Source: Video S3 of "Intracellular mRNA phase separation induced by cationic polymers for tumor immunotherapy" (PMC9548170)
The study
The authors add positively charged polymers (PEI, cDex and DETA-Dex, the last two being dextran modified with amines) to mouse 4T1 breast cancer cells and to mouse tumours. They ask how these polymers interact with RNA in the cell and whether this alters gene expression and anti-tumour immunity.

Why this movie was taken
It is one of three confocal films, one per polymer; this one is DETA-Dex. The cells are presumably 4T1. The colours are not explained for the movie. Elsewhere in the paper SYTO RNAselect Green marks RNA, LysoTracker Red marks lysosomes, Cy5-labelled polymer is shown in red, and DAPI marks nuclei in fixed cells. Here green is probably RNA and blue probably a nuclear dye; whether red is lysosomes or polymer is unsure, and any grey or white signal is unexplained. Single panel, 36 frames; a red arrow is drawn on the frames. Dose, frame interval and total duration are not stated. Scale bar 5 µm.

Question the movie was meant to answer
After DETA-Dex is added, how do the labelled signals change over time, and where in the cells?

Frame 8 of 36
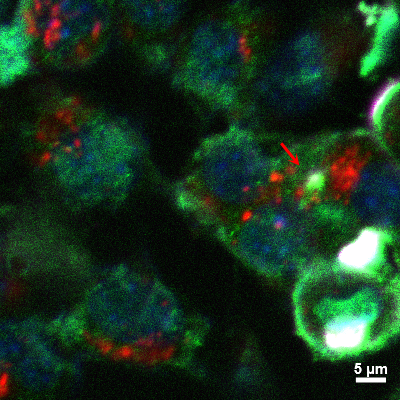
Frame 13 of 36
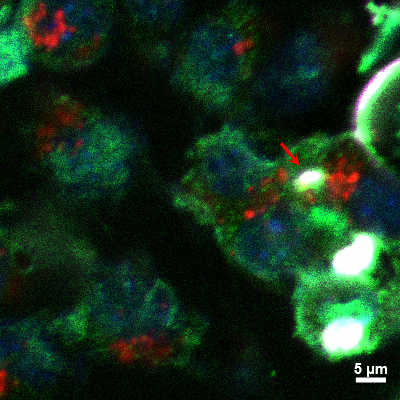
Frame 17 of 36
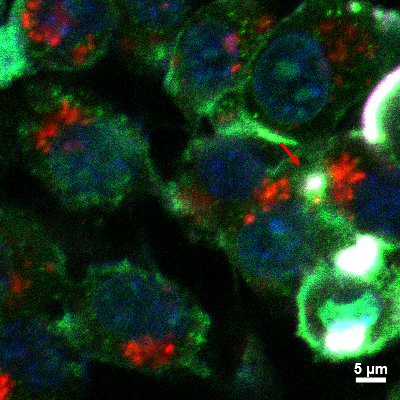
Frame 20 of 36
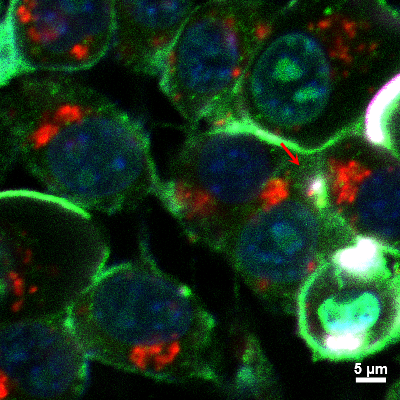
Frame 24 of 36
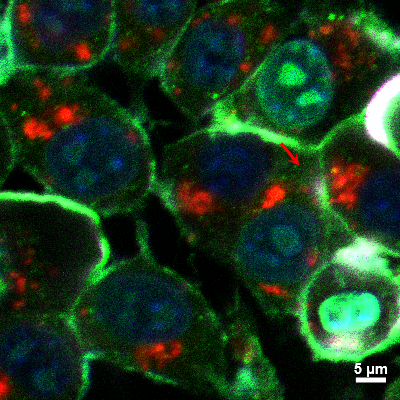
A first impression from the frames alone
The body's lifetime partly tracks an out-and-back focal excursion, but it outlasts objects that follow the excursion. Seen: thin processes and the foot at the bottom fade over about frames 4-9 and return by about frames 17-20. The upper-right fragment and the RNA-rich patch below the arrow are visible mainly between those shifts. The arrowed body also appears during the first shift, but it grows over frames 8-12 while the view is fairly steady. It remains compact at frames 18-21, after the patch and fragment have gone, and fades only later. Inference: the patch and fragment act as internal references for plane-dependent appearance. The body's growth and late loss are not explained by that excursion alone, although its first appearance may be. This matters because the movie's apparent droplet formation and degradation rests on this one body.

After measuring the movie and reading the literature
Filmed RNA droplet's lifespan is confounded by focus
The one RNA–polymer blob said to form and be degraded in this film brightens and fades while the view moves away from low-lying cell parts and back, and two unmarked blobs in the same film brighten and fade with it, so this film alone cannot show that the blob was degraded.

The film is presented as one RNA–polymer droplet forming in a cell and being degraded. The first reader saw the view move away from low-lying cell parts and return during the droplet's life, and argued that this explains its appearance but not its growth or late loss.

The decisive test cannot be run: there is no depth stack. The next best, predicting the body from focus alone, fails in part. At the same foot brightness its polymer signal is 19 going out and 55 coming back, and three gauges explain about 80% of its variation.

The excursion is real in 3 of 3 gauges: half-out and half-back at frames 4.2 and 20.3 (foot), 2.8 and 20.4 (process), 8.5 and 17.0 (left cell). It ends later than stated, near frame 26. The patch (8.2–17.5) and the upper-right fragment (6.5–16.8) sit inside it. The body does outlast both (core green 6.9–19.9, polymer 8.4–21.7), and it grows over frames 8–12 while the left field is steady.

The comparison left out better references. Two unmarked white bodies, shown as RNA plus polymer in Figure 2i, rise earlier and fade later, at about frame 24, correlating 0.86–0.89 with the marked one. It outlasts 0 of these 2. Outlasting the patch is thus not special. At matched foot brightness both of them and the patch are also brighter on the return, which suggests accumulation shared by several objects; this is inferred.

Several measurements go against a purely optical reading. The marked body loses 78% of its background-subtracted polymer signal, body A 54%; its excess on the return is the largest; its short axis barely widens. I first thought that the material only spread onto a cell border. The check did not support this: in 6 of 6 sampled frames all bright pixels lie on one side of the border, still about 1.4 µm away on average at frame 26, and the fitted total that seemed conserved was haze. A cell-surface aggregate is kept only as a possibility, about 20%.

The other films do not repeat the pattern (0 of 2): the PEI body never fades, and the cDex body fades while its neighbour persists.

The paper cites the films once and, where I read, gives no interval, focus control or stack. Focus plus shared accumulation is my best reading, about 50%; real dispersal or degradation stays open at about 25%. That single-plane lifetimes depend on focus is ordinary (PMC5943362 states the general problem); what is new is only that this one film, with this one body, is not clear evidence for degradation.

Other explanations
R1, real formation and degradation or dispersal of the marked body (authors' reading), about 25%. For: 78% of the background-subtracted polymer signal is lost, more than in A; bright pixels stay on one cell's side of the border (6 of 6 frames); growth at 8-12 with a steady view; the cDex body fades while its neighbour persists. Against: fade coincides with the focal return; 2 of 2 unmarked bodies also fade; no red excess in the body over frames 8-16 and at most 7.7 (frame 20), against 134 in a lysosome cluster, although white saturation makes this red test weak.
R2, pure focus with constant content, about 10%. For: R2 about 0.8. Against: matched-foot mismatch, about 3-frame lag, little short-axis blur.
R3, cells changing height or shape under the polymer, no stage movement, about 15%. For: the view never returns to frame 1 (correlation about 0.22 late). Image-wise inseparable from focus; it confounds the lifetime equally.
Global bleaching as sole cause: rejected; the nearby arc rises 11 to 130 and stays.

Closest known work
Nearest: PMC5943362 (opened in part): thermal drift, uneven slides and cell motion in 3D take cells out of focus in time-lapse. Same principle; it is bright-field yeast and about autofocus. Left as new: only the application to this one film and one body. PMC9548170 (source, opened): same film, fade read as degradation, no focus test. PMC13352621 (opened in part): cationic peptide–RNA coacervates in nucleoli that dissolve on peptide withdrawal; real reversibility with FRAP and medium exchange. PMC2211466 (opened in part): PEI polyplex trafficking in live COS-7 cells; no focus question. PMC4761886 (abstract only): PEI-containing polyplexes and apical entry.

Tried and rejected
WITHDRAWN after checking: (a) that total polymer signal falls only about a third over frames 21-32. That came from a Gaussian fit (57k to 38k) that absorbs haze; the direct sum halves over those frames (537 to 264) and falls 78% from its peak. (b) that the body ends up on the cell border: bright pixels remain beside it, on one side. Also dropped: patch contrast against a flank (false late peak from the border line); wide upper-right ROI (a second object enters after frame 21); bottom-cell footprint as gauge (threshold breaks after frame 24); half-times near 27-29 for A and B from a global minimum (replaced by each branch's own baseline). min(R,G,B) and min(R,B) give the same timing. No quantitative focus gauge was built in the other two films. Seven literature searches found no re-examination of this film.

